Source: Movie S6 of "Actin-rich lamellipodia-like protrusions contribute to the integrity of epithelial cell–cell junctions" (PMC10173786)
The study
The authors use electron microscopy, live imaging, proximity proteomics, an inhibitor and gene knockout in cultured Madin-Darby canine kidney (MDCK) epithelial cells to ask how MTSS1, a protein that binds phosphoinositide-rich membrane through its I-BAR domain and also binds actin monomers, is placed at cell–cell junctions and what it does there.

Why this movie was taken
It follows MTSS1 in living, untreated MDCK cells in a confluent monolayer. The single greyscale panel should be EGFP-tagged full-length MTSS1 (brighter means more MTSS1); companion movies show F-actin (mCherry-LifeAct) and both together. The channel is taken from the caption and file order, as no label is printed. Neighbours without visible signal may lie in the dark area. Confocal microscopy, 63× water objective, 37 °C, 5% CO2. The printed clock runs from 00:00 to 04:40, read as minutes:seconds, with about 29 distinct frames, so roughly 10 s apart. No scale bar is visible.

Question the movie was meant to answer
Where in the cells is MTSS1 found, and does its distribution at the cell–cell junction and cell edges change over time?

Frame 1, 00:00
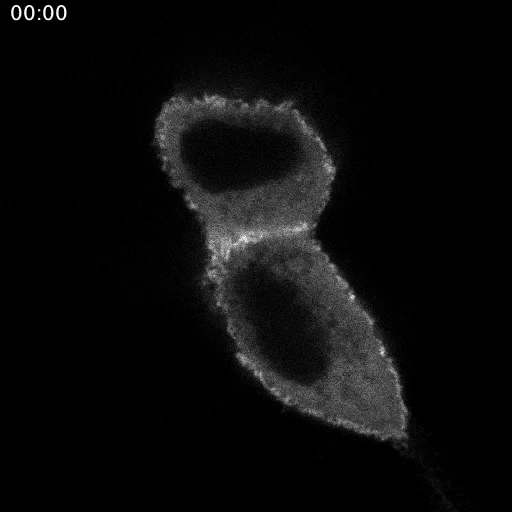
Two MDCK epithelial cells expressing MTSS1 share one cell–cell junction within a confluent layer, so the dark space around them is occupied by unlabelled neighbours and their other borders are probably cell–cell contacts too, with only one side visible. In such monolayers E-cadherin holds neighbours together while actin beneath the membrane pushes and pulls on the contact, so the membrane has to be constantly shaped and kept in register. MTSS1 could link the two: from other work its I-BAR domain favours outward-curving protrusions, its WH2 domain binds actin monomers, and it takes part in lamellipodia-like protrusions at epithelial junctions (PMC11615175). The movie asks whether MTSS1 stays at these borders or is continually redistributed.

At the start, MTSS1 is split between a diffuse cytoplasmic pool and the plasma membrane, and is largely excluded from both nuclei. It is strongest along the shared junction, where a dense band frays at one end into short streaks, perhaps membrane folds or small protrusions. Two labelled membranes meet here, so some of the extra signal may simply be doubling. That cannot explain the two puncta on the lower cell's single-labelled border that are just as bright, nor the small teeth along the other borders, which suggest MTSS1 gathers at small patches of curved membrane. A faint streak trails from the lower cell's pointed end; a companion recording of the same cells shows it is rich in F-actin, so MTSS1 does not simply mark every actin structure. One frame cannot show how long any patch lasts.

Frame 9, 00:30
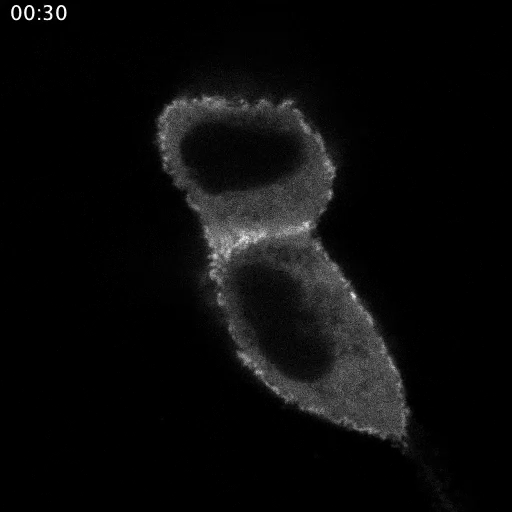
MTSS1 keeps its overall placement while the fine pattern at the membrane is remodelled within tens of seconds. The shared junction remains its most enriched site throughout, so the band there is a standing feature of the contact rather than a brief burst. At its frayed end the streaks shift and become finer and more closely spaced without disappearing, and by 00:30 tiny spikes start to point outward from the adjoining border. Small folds or protrusions are probably being rearranged within a contact zone that itself stays in place.

Along the border the lower cell shares with its unlabelled neighbours, patches differ in lifetime. One bright punctum holds its place and intensity for the full 30 s, while an equally bright one nearer the pointed end loses most of its excess and fades into the rim. Because the first stays bright, bleaching is an unlikely cause; MTSS1 probably leaves as a local protrusion flattens, or the protrusion slips out of the optical section. Small dark spots that exclude MTSS1, probably vesicles, become visible in the cytoplasm just beneath the junction from about 00:20. The lower nucleus gains a crisper edge facing the junction, which could be slight nuclear movement or focus drift.

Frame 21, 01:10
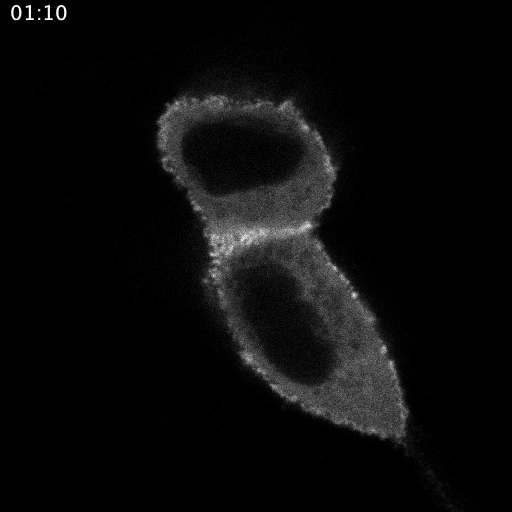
MTSS1 is being redistributed locally along the membrane while its overall enrichment at the junction holds. Toward the lower cell's pointed end, MTSS1 returns over about 30 s to essentially the same stretch of border where a punctum had faded by 00:30, while the older punctum nearer the junction has now stayed in place for at least 70 s. Recovery at one site beside persistence at another argues against a cell-wide change in MTSS1 level and suggests that some border sites are reused. The cytoplasmic pool probably supplies them as membrane bends outward or phosphoinositides cluster, though a protrusion tilting in and out of the optical section would look similar.

On the border beside the junction's frayed end, MTSS1 now outlines a comb of short, closely spaced fingers, clear from about 00:40, and the frayed end itself turns from streaks to a more granular pattern. Just beyond the comb, a tiny MTSS1-bearing dot outside the rim, faint at the start, becomes clearer from 00:50 and persists. The companion F-actin recording of these cells shows actin in the same fingers and dot, so these are probably small actin-based protrusions pushing against the neighbouring cell. The lower nucleus begins to show a shallow notch on the side facing the broad cytoplasm.

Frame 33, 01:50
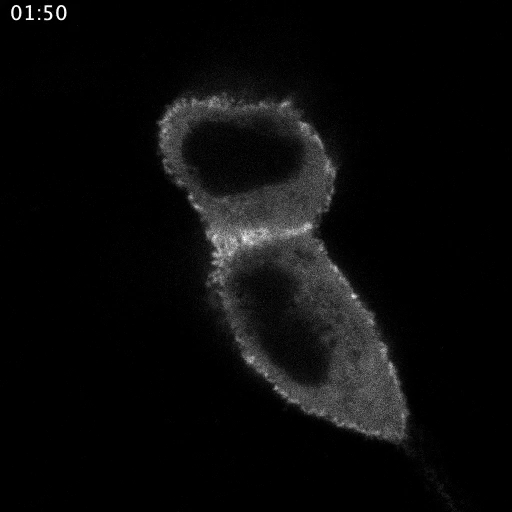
MTSS1 outlines a growing protrusion beside the junction's frayed end while its junctional enrichment holds. The dot outside the lower cell's rim joins the border as a pointed wedge by 01:30–01:40, when the outline of this stretch is at its most uneven, then broadens and loses its sharp tip by 01:50. Next to it a faint, veil-like lobe spreads outward over the dark neighbour, also seen with F-actin in the companion recording. A thin, actin-containing sheet sliding along the neighbour, like a small lamellipodium, would look like this; MTSS1 is only weak in the veil and denser where it meets the rim. The frayed end itself remains granular, with its fine grains still rearranging.

The punctum on the lower cell's border nearest the junction has now held its place for 110 s at nearly its first brightness, although single molecules could still be exchanging there. The patch toward the pointed end dims only slightly and remains. Inside the lower cell, the nuclear edge facing the broad cytoplasm becomes more deeply indented, with the MTSS1-excluding spots still scattered beside it. The upper nucleus barely changes, which favours local movement or tilting of the lower nucleus, but a small focus shift across a sloping nucleus could look the same.

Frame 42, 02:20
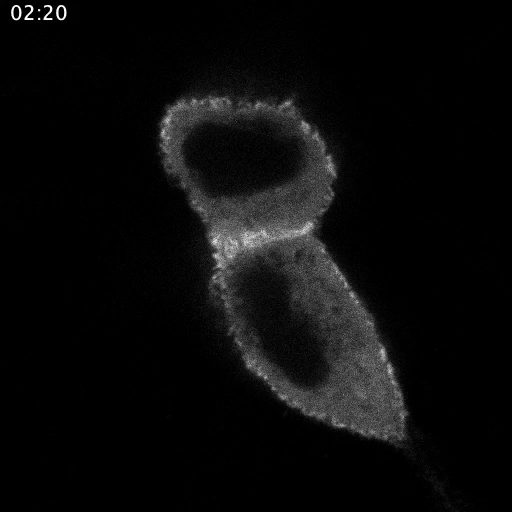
MTSS1 leaves a border patch that had lasted almost two minutes, while its enrichment at the junction persists. The bright punctum on the lower cell's border nearest the junction loses more than half of its excess over the surrounding rim between 01:50 and 02:10, leaving only small, weaker puncta in that stretch. F-actin at the same spot in the companion recording shows no matching loss, so MTSS1 probably disperses from the membrane there, as local curvature or phosphoinositide content changes, rather than the whole site moving out of the section. Short segments nearer the pointed end brighten over the same interval, so the change is not a uniform loss.

Beside the frayed end, the protruding wedge and veil resolve into a loop: MTSS1 traces its edge around a darker interior by 02:20. Farther along that border a thin, rod-like spike begins to stand off the rim, probably a small finger-like protrusion. At the junction, the band looks more continuous toward its unfrayed end, while the frayed part stays granular and has become broader than at the start, roughly 18 against 12 pixels wide. Just beneath, the dark spots that exclude MTSS1 become clearer, consistent with vesicles. The lower nucleus's indentation deepens while the upper nucleus barely changes, so local nuclear movement or tilting remains plausible.

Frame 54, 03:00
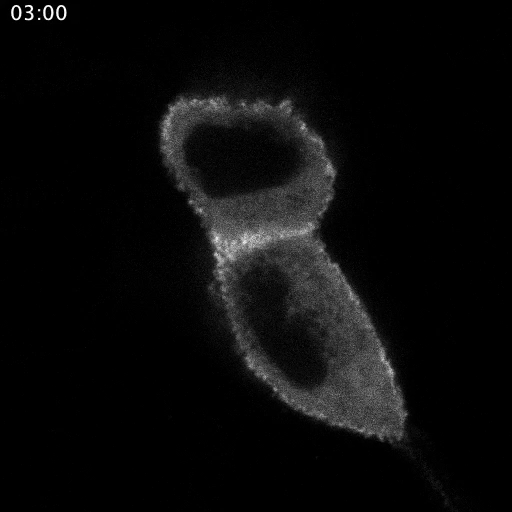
MTSS1 keeps its enrichment at the junction while the membrane around the contact continues to remodel. The band dims and broadens slightly toward its unfrayed tip but stays dense toward the frayed end, so even this long-lived pool is not uniform along the contact. Next to that tip, the lower cell's border develops a small outward shoulder by 02:40 that persists, perhaps because cortical tension relaxes locally or the cell edge protrudes slightly.

Beside the frayed end, the MTSS1-outlined loop is sharpest at 02:40; its sides then weaken, but its outer tip is still visible at 03:00, as if the protrusion were thinning or withdrawing. The rod-like spike farther along the same border stands out at 02:30 and is gone by 02:40, so the finest protrusions last only about 20–30 s. The bright segments toward the pointed end persist through 03:00. On the upper cell's far border, MTSS1 follows teeth that become more deeply separated by a gap, so protrusive remodelling is not confined to one place.

The lower nucleus becomes almost two-lobed as cytoplasm fills its indentation, and its outline has shrunk by about an eighth since 01:10 while the upper nucleus keeps its area within a few per cent. A local movement or tilt of the lower nucleus fits better than a uniform focus shift, though a sloping nucleus could exaggerate a small one.

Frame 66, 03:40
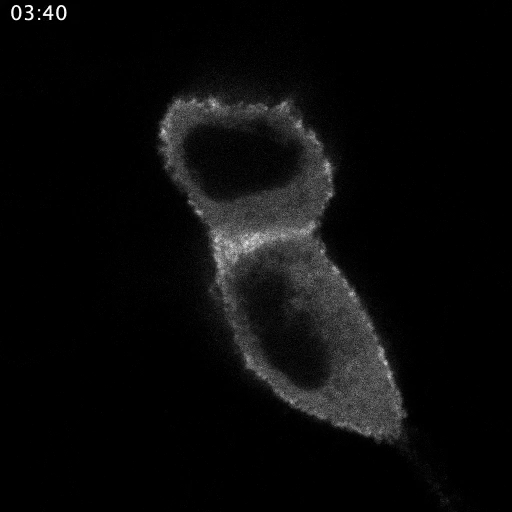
MTSS1 stays most concentrated at the junction while its fine arrangement there keeps changing. At the frayed end, short streaks running across the contact separate most clearly around 03:10–03:20, then blend into a broader granular patch by 03:40. Such recurrence in one place suggests that the overlapping membranes repeatedly fold or extend small protrusions there, probably with actin's help, while MTSS1 stays enriched.

The border just beside the frayed end, which carried the comb of short fingers earlier, becomes almost smooth by 03:40, and the same smoothing appears with F-actin in the companion recording, so these protrusions were probably withdrawn rather than merely losing MTSS1. The loop beyond it is still faintly visible, with its tip the brightest part. Along the lower cell's border toward its unlabelled neighbour, MTSS1 near the pointed end remains in bright segments, so some patches last more than a minute. Farther up that border, MTSS1 resolves into a row of small puncta by 03:40.

The lower nucleus's indentation becomes hazier at its edge while the areas of both nuclei stay nearly constant, so this detail alone cannot decide between a slight focus shift and nuclear movement.

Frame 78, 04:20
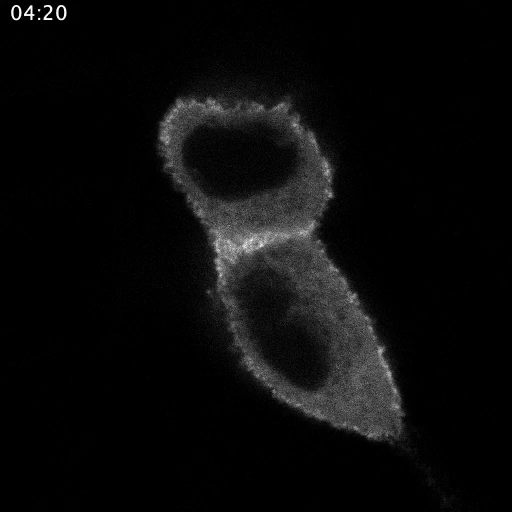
MTSS1 holds its enrichment at the junction, but the most concentrated part of that pool is reorganised within tens of seconds. Beside the frayed end, the band coarsens from fine streaks into a small ring-like cluster that starts to show at 04:00, is clearest at 04:10 and still has a dark centre at 04:20. In the companion recording a dense, unringed F-actin patch occupies the same place throughout, so a membrane fold or small protrusion with an actin core, cut across by the optical section and lined by MTSS1, could produce this.

Along the lower cell's border toward its unlabelled neighbour, the bright segment toward the pointed end persists. The row of puncta higher up weakens, and a new cluster appears close to where the long-lived punctum once sat, only at 04:20, so its lifetime is unknown. The loop beside the frayed end shrinks to a dot just outside the rim, perhaps the tip of a protrusion whose stalk lies out of section.

Dark spots beneath the junction are distinct again and the nuclear indentation sharpens, so their earlier fading was probably focus drift or vesicle movement rather than lasting loss.

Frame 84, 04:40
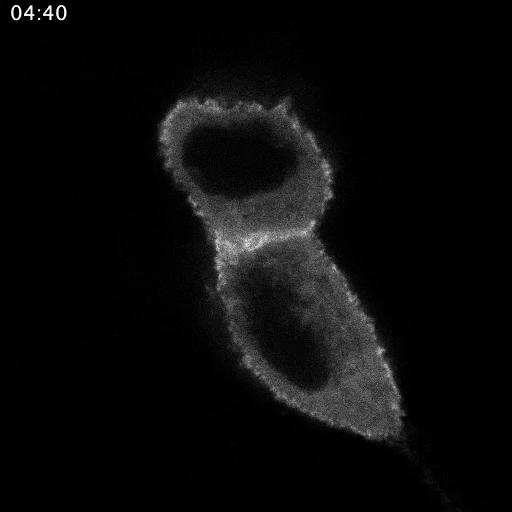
MTSS1 ends the movie as it began, most concentrated at the junction, while its fine arrangement there keeps turning over. The ring-like cluster beside the frayed end is breaking up at 04:30 and has become a compact, streaky patch by 04:40, so it lasted roughly 30 s. The dense F-actin patch at the same place in the companion recording outlasts it, so MTSS1 probably rearranged around a longer-lived actin-rich fold. The rest of the band looks more continuous out to its unfrayed tip.

On the lower cell's border toward its unlabelled neighbour, the cluster new at 04:20 stays in place through 04:40, as does the segment toward the pointed end. The dot outside the opposite rim fades to a faint smear. Haze fills the lower nucleus's upper lobe and the upper nucleus's contour shifts slightly, so focus drift may contribute.

Over 4 min 40 s, this supports a lasting junctional pool with patches at the borders that persist for seconds to minutes. Against this turnover one change is slow: the frayed part of the junction has broadened by about half since the start, mostly within the first two to three minutes, as if the overlap between the two cells widened or the contact tilted. Molecular exchange and whether actin drives these changes remain untested here.

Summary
MTSS1 is partitioned between a diffuse cytoplasmic pool, largely excluded from nuclei, and the plasma membrane, where the two MDCK cells concentrate it at their shared junction. From other work, its I-BAR domain favours outward-curving membrane, its WH2 domain binds actin monomers, and it takes part in lamellipodia-like protrusions at epithelial junctions (PMC11615175). A companion recording of the same cells shows F-actin in the same teeth, loop and junctional band.

The junctional pool lasts from 00:00 to 04:40, but its fine structure turns over. The frayed end changes from streaks to grains by 01:10, shows cross-running streaks around 03:10–03:20, and carries a ring-like cluster from about 04:00 that is fading at 04:30. It also broadens slowly, by about half. On the adjoining border, MTSS1 outlines a comb of short fingers (00:40–02:10) and a protrusion that grows from a dot to a wedge and veil (01:20–01:50), forms a loop (02:20–02:40) and shrinks to a dot by 04:10. Elsewhere, one punctum lasts nearly 2 min before losing most of its excess by 02:10, without matching loss of F-actin; another fades by 00:30 and MTSS1 then returns near the same site. MTSS1 probably gathers on folds and small protrusions as they form and disperses as they flatten. Overall MTSS1 level changes little; slight focus drift may account for some finer changes.

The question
The movie answers it partly. MTSS1 is enriched at the junction in every frame shown (00:00, 01:10, 02:20, 03:40, 04:40) and more weakly, in puncta and teeth, along the other borders. Its overall distribution is stable, while local patches change: compare the border beside the frayed end at 01:10, 02:40 and 03:40, and the lower cell's other border at 01:50 and 02:10.

Two things remain open. The shared contact contains two labelled membranes, so enrichment per membrane is unproven. The other borders probably meet unlabelled neighbours, since the layer is confluent, but those neighbours' membranes are not seen here. With one optical section about every 10 s, true turnover cannot be separated fully from movement out of focus, and molecular exchange is not measured.

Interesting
1. The junction is asymmetric: MTSS1 forms a narrow line at one end and a broad, streaky patch at the other, which widens in both MTSS1 and F-actin. The membranes may interdigitate more, or the contact may simply tilt. I am confident of the pattern, not its cause. Fast z-stacks with differently tagged MTSS1 in each cell, or correlative electron microscopy, would tell.

2. Protrusions are remodelled locally rather than cell-wide: the comb beside the frayed end smooths by 03:40, while the teeth on the upper cell's far border become more deeply separated after about 02:20. MTSS1 is almost absent from the actin-rich streak at the lower cell's tip, so it does not simply follow actin, unless that streak belongs to a cell without MTSS1. A membrane marker, labelled neighbours and an I-BAR mutant would test whether MTSS1 follows curvature or membrane amount.

3. The lower nucleus becomes notched on its cytoplasmic side from about 01:00 and its outline shrinks by about an eighth between 01:10 and 02:40, while the upper one changes by only a few per cent. This suggests local nuclear deformation or tilt, but a sloping nucleus in a drifting section is not excluded. A nuclear-envelope marker imaged in three dimensions would settle it.

